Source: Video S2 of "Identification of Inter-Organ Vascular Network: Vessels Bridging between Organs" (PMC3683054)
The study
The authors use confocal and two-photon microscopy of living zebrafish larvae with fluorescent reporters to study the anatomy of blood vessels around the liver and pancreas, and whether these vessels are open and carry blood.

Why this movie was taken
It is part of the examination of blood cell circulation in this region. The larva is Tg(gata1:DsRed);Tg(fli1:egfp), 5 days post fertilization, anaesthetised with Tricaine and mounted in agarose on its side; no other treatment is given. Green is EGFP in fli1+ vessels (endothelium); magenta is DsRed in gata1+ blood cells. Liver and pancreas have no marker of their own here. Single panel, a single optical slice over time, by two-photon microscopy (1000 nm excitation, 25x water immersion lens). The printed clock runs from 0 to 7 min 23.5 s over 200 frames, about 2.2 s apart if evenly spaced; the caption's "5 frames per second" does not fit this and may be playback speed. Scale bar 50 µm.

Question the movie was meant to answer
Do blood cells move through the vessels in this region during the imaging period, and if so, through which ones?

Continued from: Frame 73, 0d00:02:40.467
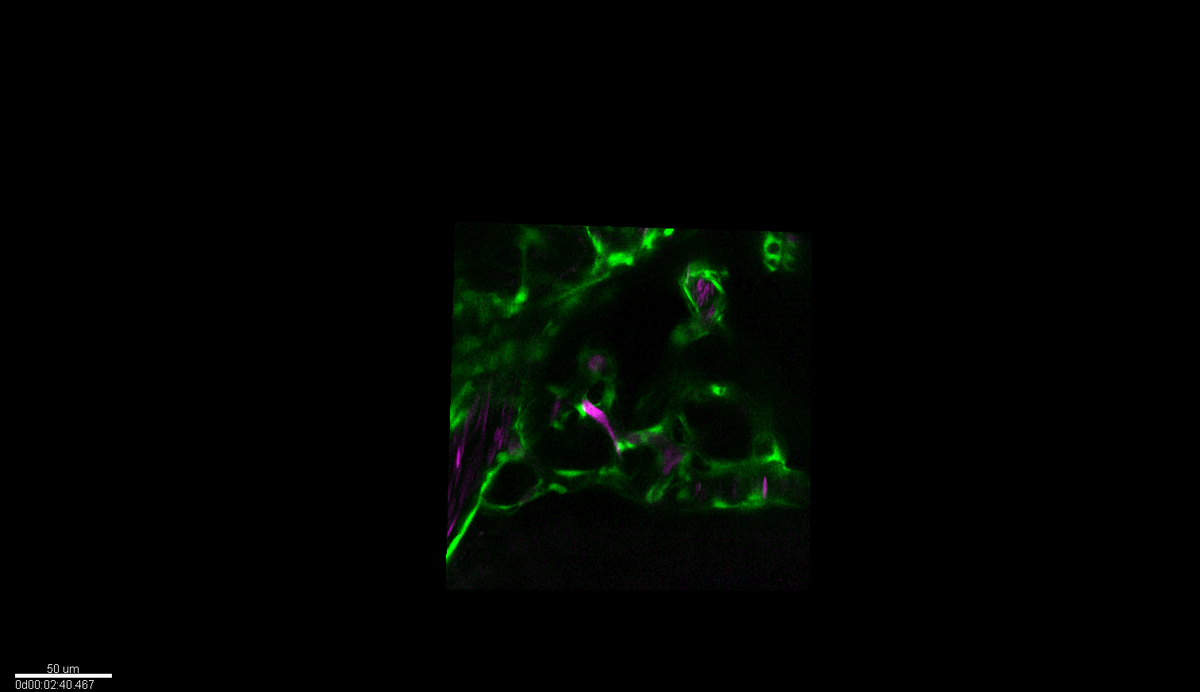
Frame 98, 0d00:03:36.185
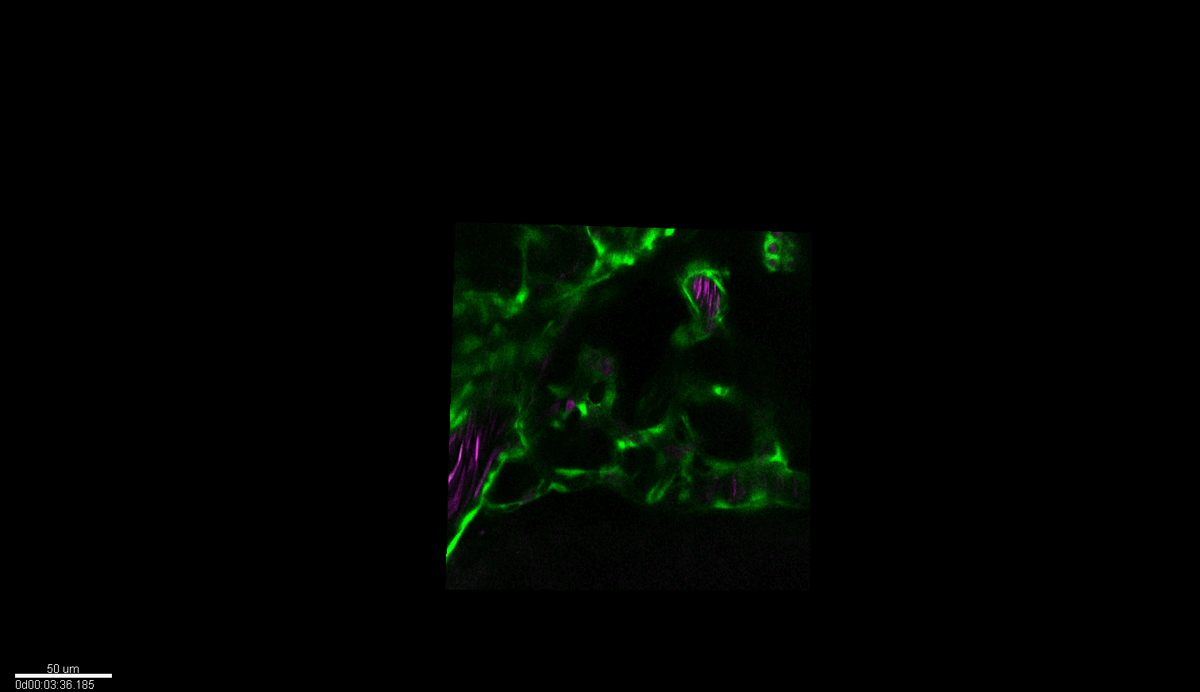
Red cells keep crossing the mesh a few at a time, and its thin-walled connection has been used again. The long DsRed body was gone by the next scan, when compact cells lay in the branch and in the short tube, and the mesh was nearly empty by 169 s. At about 176 s a new, thinner body about 45 µm long ran from the endothelial node through the same gap and on to the mesh's lower border, as at 53 s. It was gone within one scan, so cells cross this capillary quickly.

The left vessel's suspected branch also gained support. At about 187 s, one compact cell lay inside its inner corner, a smaller DsRed body just across the endothelial wall, and another in the lower channel. That row fits an open connection, although the cells were not followed and direction is unresolved. At about 207 s, DsRed again occupied both the corner and the lower channel.

A bright cell lay atop the mesh at about 189 s and had gone by the next scan, when a thin thread again linked the region below the upper-right vessel to the branch. A compact cell now lies beside the endothelial node. The far upper-right pair filled repeatedly, brightly in the lower profile at about 207 s. Streaming continues in the large vessels, more weakly in the lower-right one.

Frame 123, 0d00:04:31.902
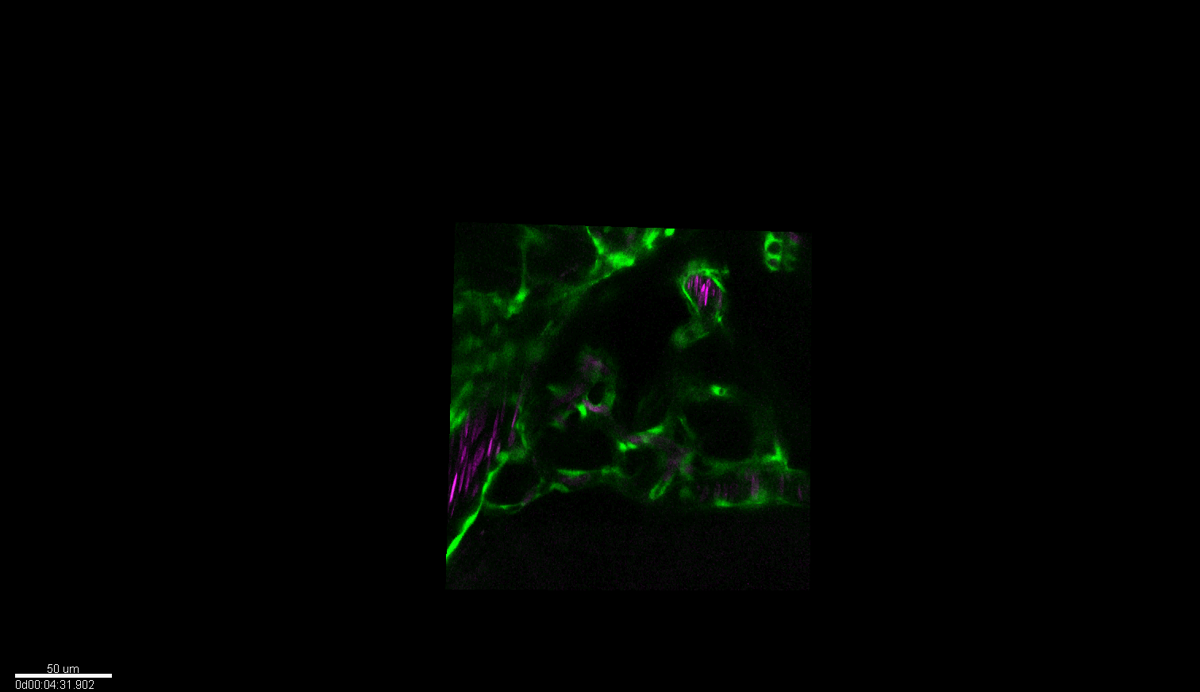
Red cells continue to use the mesh in short bursts, and this interval fills in two of its routes. At about 225 s, a DsRed body roughly 35 µm long ran obliquely from beside the ringed profile toward the left vessel, then was gone a scan later. It is probably one or a few moving cells stretched by the scan, and it marks an open channel on the mesh's left side. At about 232 s, DsRed lay at the left vessel's inner corner, on this oblique path and at the mesh top in one scan, hinting that the path joins the left vessel, though no cell was followed through.

At 243–247 s cells passed through the branch's outlet. At about 245 s three separate DsRed bodies lay in the branch, its widening and the short endothelial tube; at 247 s one bright body lay just beyond the tube's outer end, curving toward the mesh's lower border, and the other sites were empty. This again fits movement from branch through tube and out, as with the slower cells before.

At about 252 and 256 s weak DsRed marked the thin-walled connection again. Now weak signal occupies the mesh top, left side, branch and lower channel together, and curves beneath the ringed profile, whose centre stays dark. Traffic seems to be shared among parallel paths, while the large vessels stream on.

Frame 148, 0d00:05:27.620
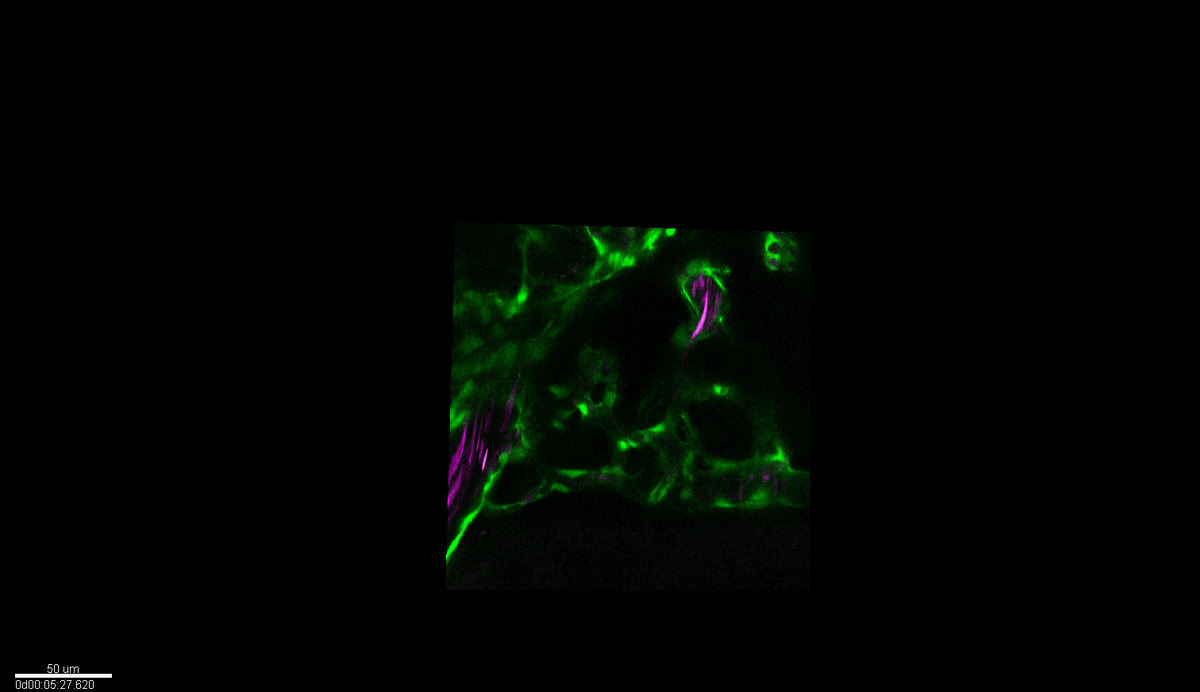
Red cells are still crossing the mesh in bursts, and the lower channel now shows its clearest passage. At about 301 s a bright DsRed body roughly 45 µm long ran from just outside the left vessel's inner corner down and along the lower channel, while a streak marked the path beside the left vessel. It had gone by the next scan. This is the best evidence yet that the lower channel opens to the left vessel at that corner, although the crossing of the wall itself was not seen and direction is unresolved.

The thin-walled connection was also reused, faintly at 299 s and more strongly at 314 s. DsRed filled the branch at about 281 s, and at 319 s a bright, bent body roughly 20–25 µm long lay across its widening, probably two or more cells bunched at a junction; it had broken up a scan later. At 276–283 s a dim body moved about 11 µm down the short tube and out of its far end, again away from the branch.

The mesh is now nearly empty except for weak signal in the lower channel. In the upper-right vessel, a DsRed streak about 25 µm long curves into the lower end, and a very faint thread continues beyond it toward the mesh. Threads along this line at 107, 154, 192 and 316 s make a narrow linking vessel likely.

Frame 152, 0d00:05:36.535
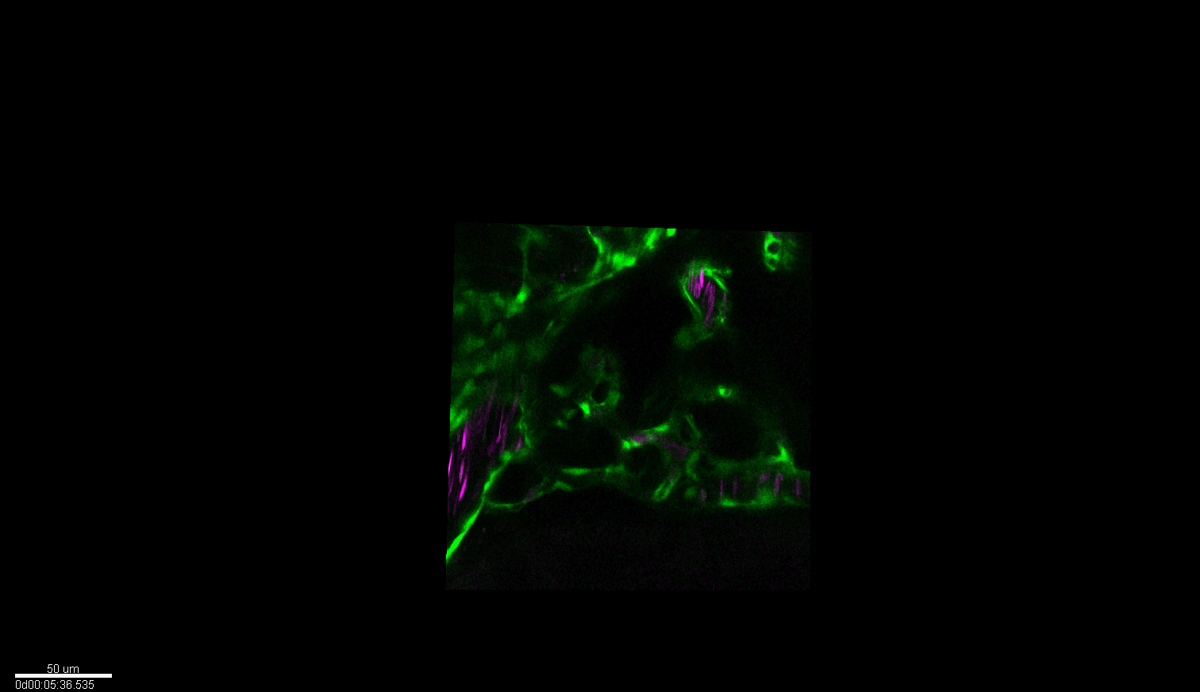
Another small burst of red cells is passing through the mesh, and its order hints at a route. At about 330 s a cell appeared in the branch. By 332 s weak DsRed also marked the mesh top, the endothelial node below the ringed profile and the branch's widening. At 334 s the branch had largely cleared while the node stayed marked, and now the node is nearly clear and the branch and widening have refilled. That fits cells moving from the node into the branch, but the branch had DsRed first and no single cell was followed, so direction remains a guess.

Brief stops recur where branches are suspected: at 334 s compact cells lay at the left vessel's inner corner and the upper-right vessel's side wall, and both have moved on. The faint thread below the upper-right vessel did not return in these scans, as expected of a narrow vessel that is seldom used. The lower-right vessel carries several separate, short DsRed bodies lying across its axis, either cells seen edge-on or cells drawn thin because they move fast while the laser scans; their number is within its usual range, so its traffic has not clearly changed.

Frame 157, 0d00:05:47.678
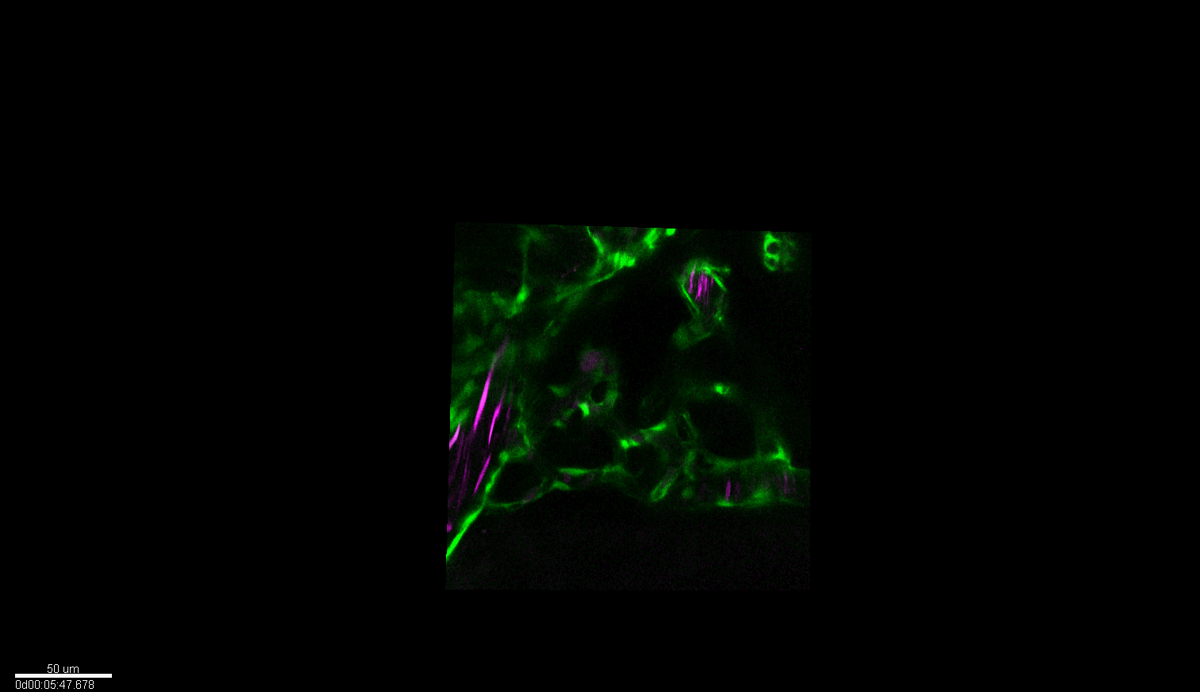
A red cell has used the left vessel's suspected side branch, but which way it went cannot be told. At about 345 s a small, bright body sat at the mesh side of the endothelial corner, and it is now gone, with weak DsRed in the nearby lower channel. A body inside the corner at 343 s might be the same cell before it left, but similar bodies stream past that wall in many scans, and the lower channel already held faint signal. The site itself is well supported, because it lies at the end of the route that a long DsRed body marked at about 301 s.

In the left vessel, streaks have become longer and brighter, one about 50 µm, probably because cell speed changed relative to the scan, perhaps with heartbeat phase. The mesh branch and its widening stayed weakly marked until about 343 s, then largely cleared, while a rounded DsRed haze returned at the mesh top. A cell crossed the far upper-right ringed profile at about 341 s, and another paused briefly at the upper-right vessel's side wall at about 345 s, both consistent with repeated use of these sites.

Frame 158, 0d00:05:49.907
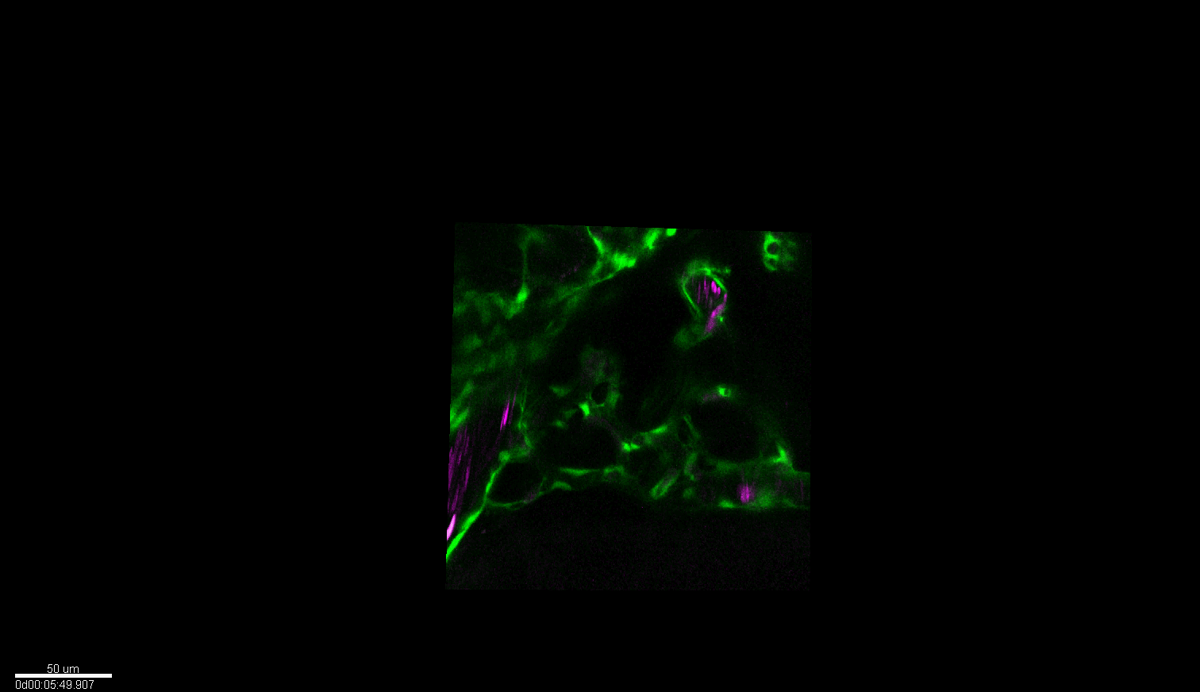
Red cells are again spreading along the thin-walled connection across the mesh. A faint DsRed arc about 20 µm long now runs from the endothelial node below the ringed profile to the branch, which was weakly marked a scan ago and is now nearly dark. It follows the path seen many times before, most clearly at about 53, 105, 160, 176 and 314 s, so this is a regularly used capillary, though its direction is still unreadable. The haze atop the mesh faded at the same time, so cells there may have fed this path, or simply left the slice.

In the left vessel, the long streaks have given way to shorter, mostly fainter ones, showing that their length varies from scan to scan, probably with pulsatile speed and the number of cells in the plane. A tapered body about 15 µm long lies against the upper-right vessel's side wall near its lower end, again at the suspected branch. One compact cell in the lower-right vessel replaces the thin bodies there, so its traffic continues.

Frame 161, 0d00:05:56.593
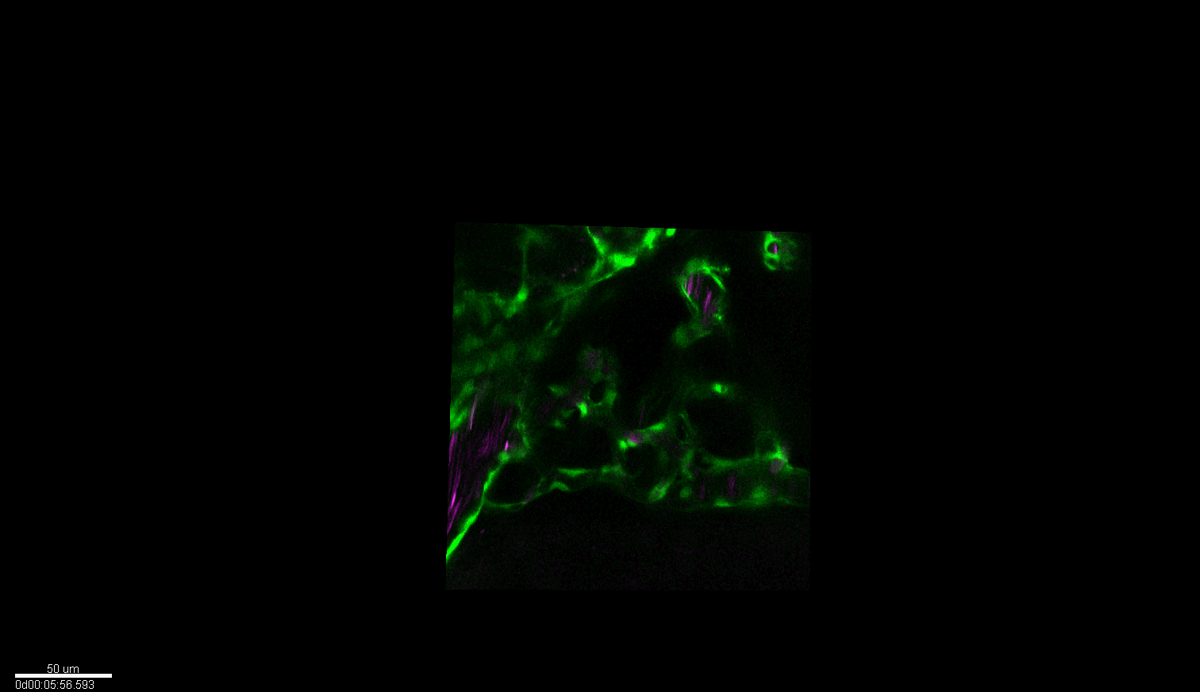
Red cells keep crossing the mesh in small bursts, and the left vessel's side branch was used again. At about 354 s a bright, compact body sat at the endothelial corner on the mesh side, where one sat at 345 s. Now a smaller one lies slightly toward the left vessel's lumen. These may be one cell moving back toward the lumen or two different cells, so the direction of flow through this corner stays open.

The arc across the thin-walled connection cleared within about 2 s, as weak DsRed touched the ringed profile's side. The branch was nearly dark then, refilled weakly by 354 s and is brighter now, while faint signal also occupies the mesh's left side and top. The gap leaves the arc's cells unlinked to this refill. A short DsRed thread now rises from the branch toward the upper-right vessel, along the line marked at 328 s, which strengthens the case for a narrow linking vessel.

In the far upper-right pair, compact bodies lay at the ringed profile's rim and just beside it at 354 s, and one is now inside the ring, again supporting open lumens. A cell now lies near the lower-right vessel's upper wall, while fainter streaks show continuing flow.

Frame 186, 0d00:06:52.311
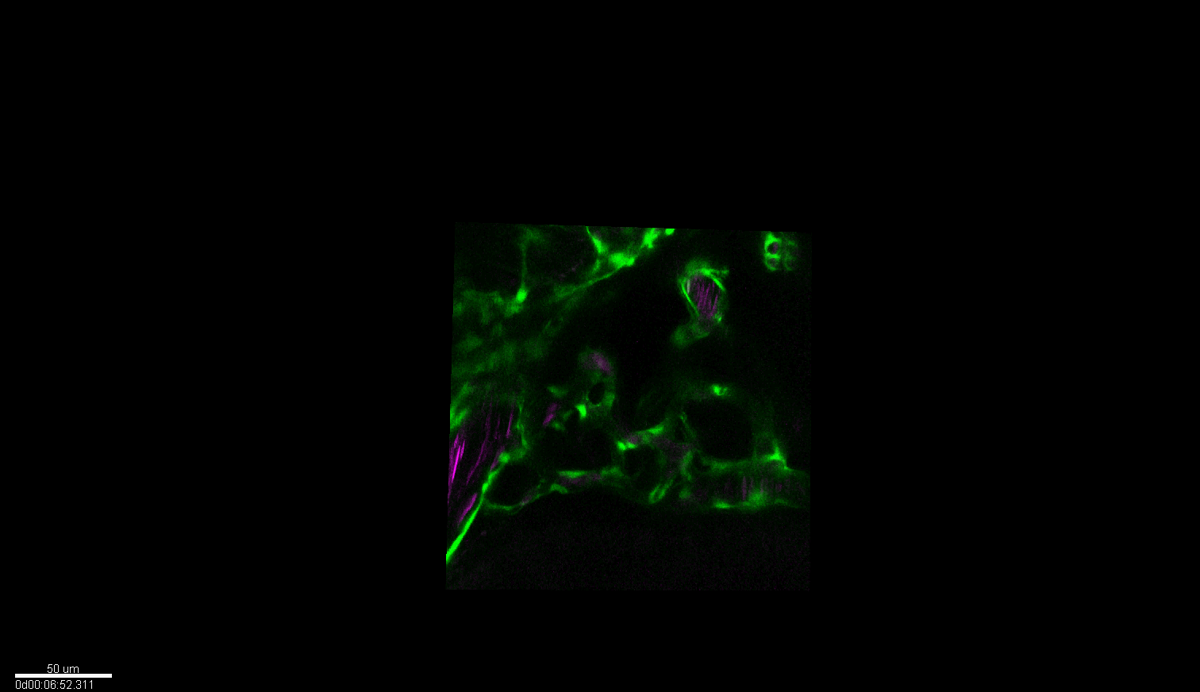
Red cells are still crossing the mesh by several parallel paths, and its outlet again shows a direction. Between 359 and 365 s a DsRed body moved about 16 µm from the mouth of the short endothelial tube to its far end; another followed the same course at 388–390 s. With the slower cells seen earlier, this makes flow from the branch out through the tube well supported.

The mesh's left side carried its heaviest traffic of the interval at about 388 s, when a broad DsRed body roughly 30 µm long stretched from the mesh top down beside the ringed profile, showing that these two parts are joined. It had cleared by the next scan. At about 403 s an elongated body about 15 µm long lay on that path, and now another lies farther along it; about 9 s separates them, so they are probably different cells.

At about 359 s a thin thread again ran from the upper-right vessel's lower end toward the mesh, and at 361 s weak DsRed curved from the left vessel's corner into the lower channel. The mesh was nearly empty by 394 s, and weak DsRed now fills its top, branch, widening and lower channel together. The ringed profile's centre stayed dark throughout, so few cells use it, though plasma could still flow. All three large vessels keep carrying cells.

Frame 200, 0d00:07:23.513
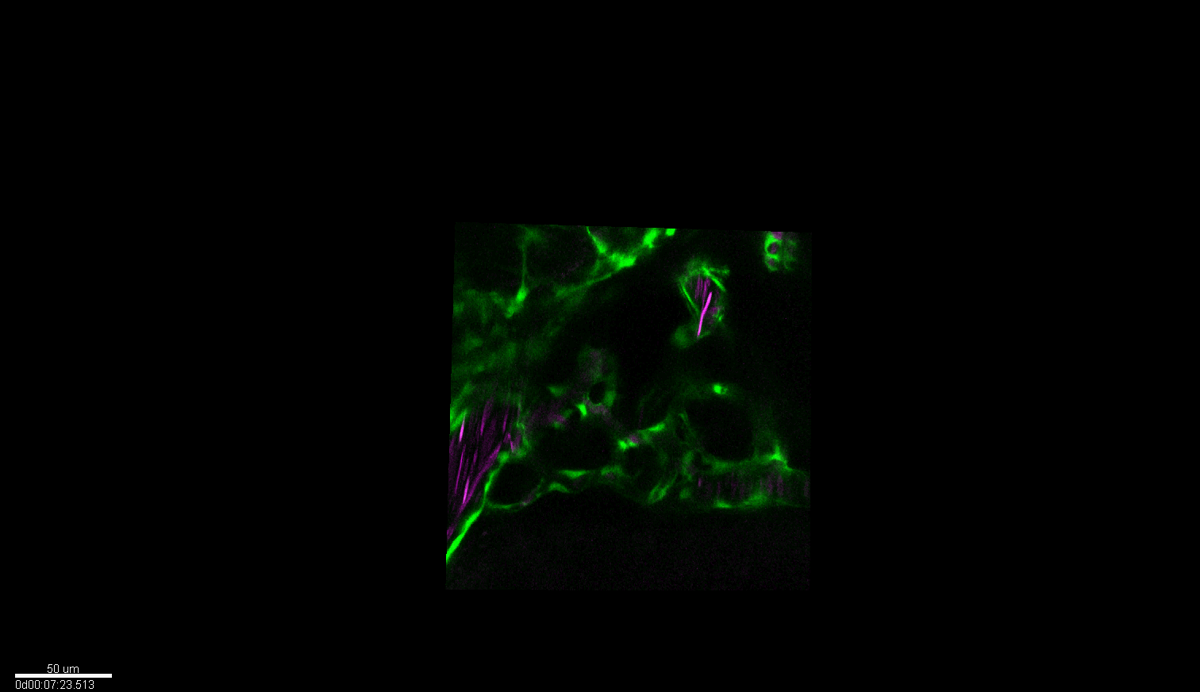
Red cells are still crossing the mesh in bursts at the end of the recording, and nothing stayed blocked. At about 417 s a rounded DsRed body about 15 µm across filled the branch's widening, by 428 s the mesh was nearly empty, and at 430 s another bright body lay in the widening and left within one scan. Bright cells lay atop the mesh at about 419, 432 and 439 s, and the profile was nearly clear between the last two, so these were probably separate cells, each passing quickly.

Weak DsRed now spans the gap between the left vessel's inner border and the endothelial node, supporting a junction of the oblique path with the left vessel. At about 437 s a compact cell lay in the lower channel, and at 439 s a thin streak again traced the channel beside the left vessel. At about 423 s a faint thread again linked the upper-right vessel to the mesh, one of several passages along this narrow vessel.

Over these seven minutes, then, cells stream continuously in the left and upper-right vessels, more weakly in the lower-right one, and intermittently through the mesh. Only in the short tube below the branch could slow cells be followed, and they always left the branch through it; elsewhere, flow direction remains unresolved.

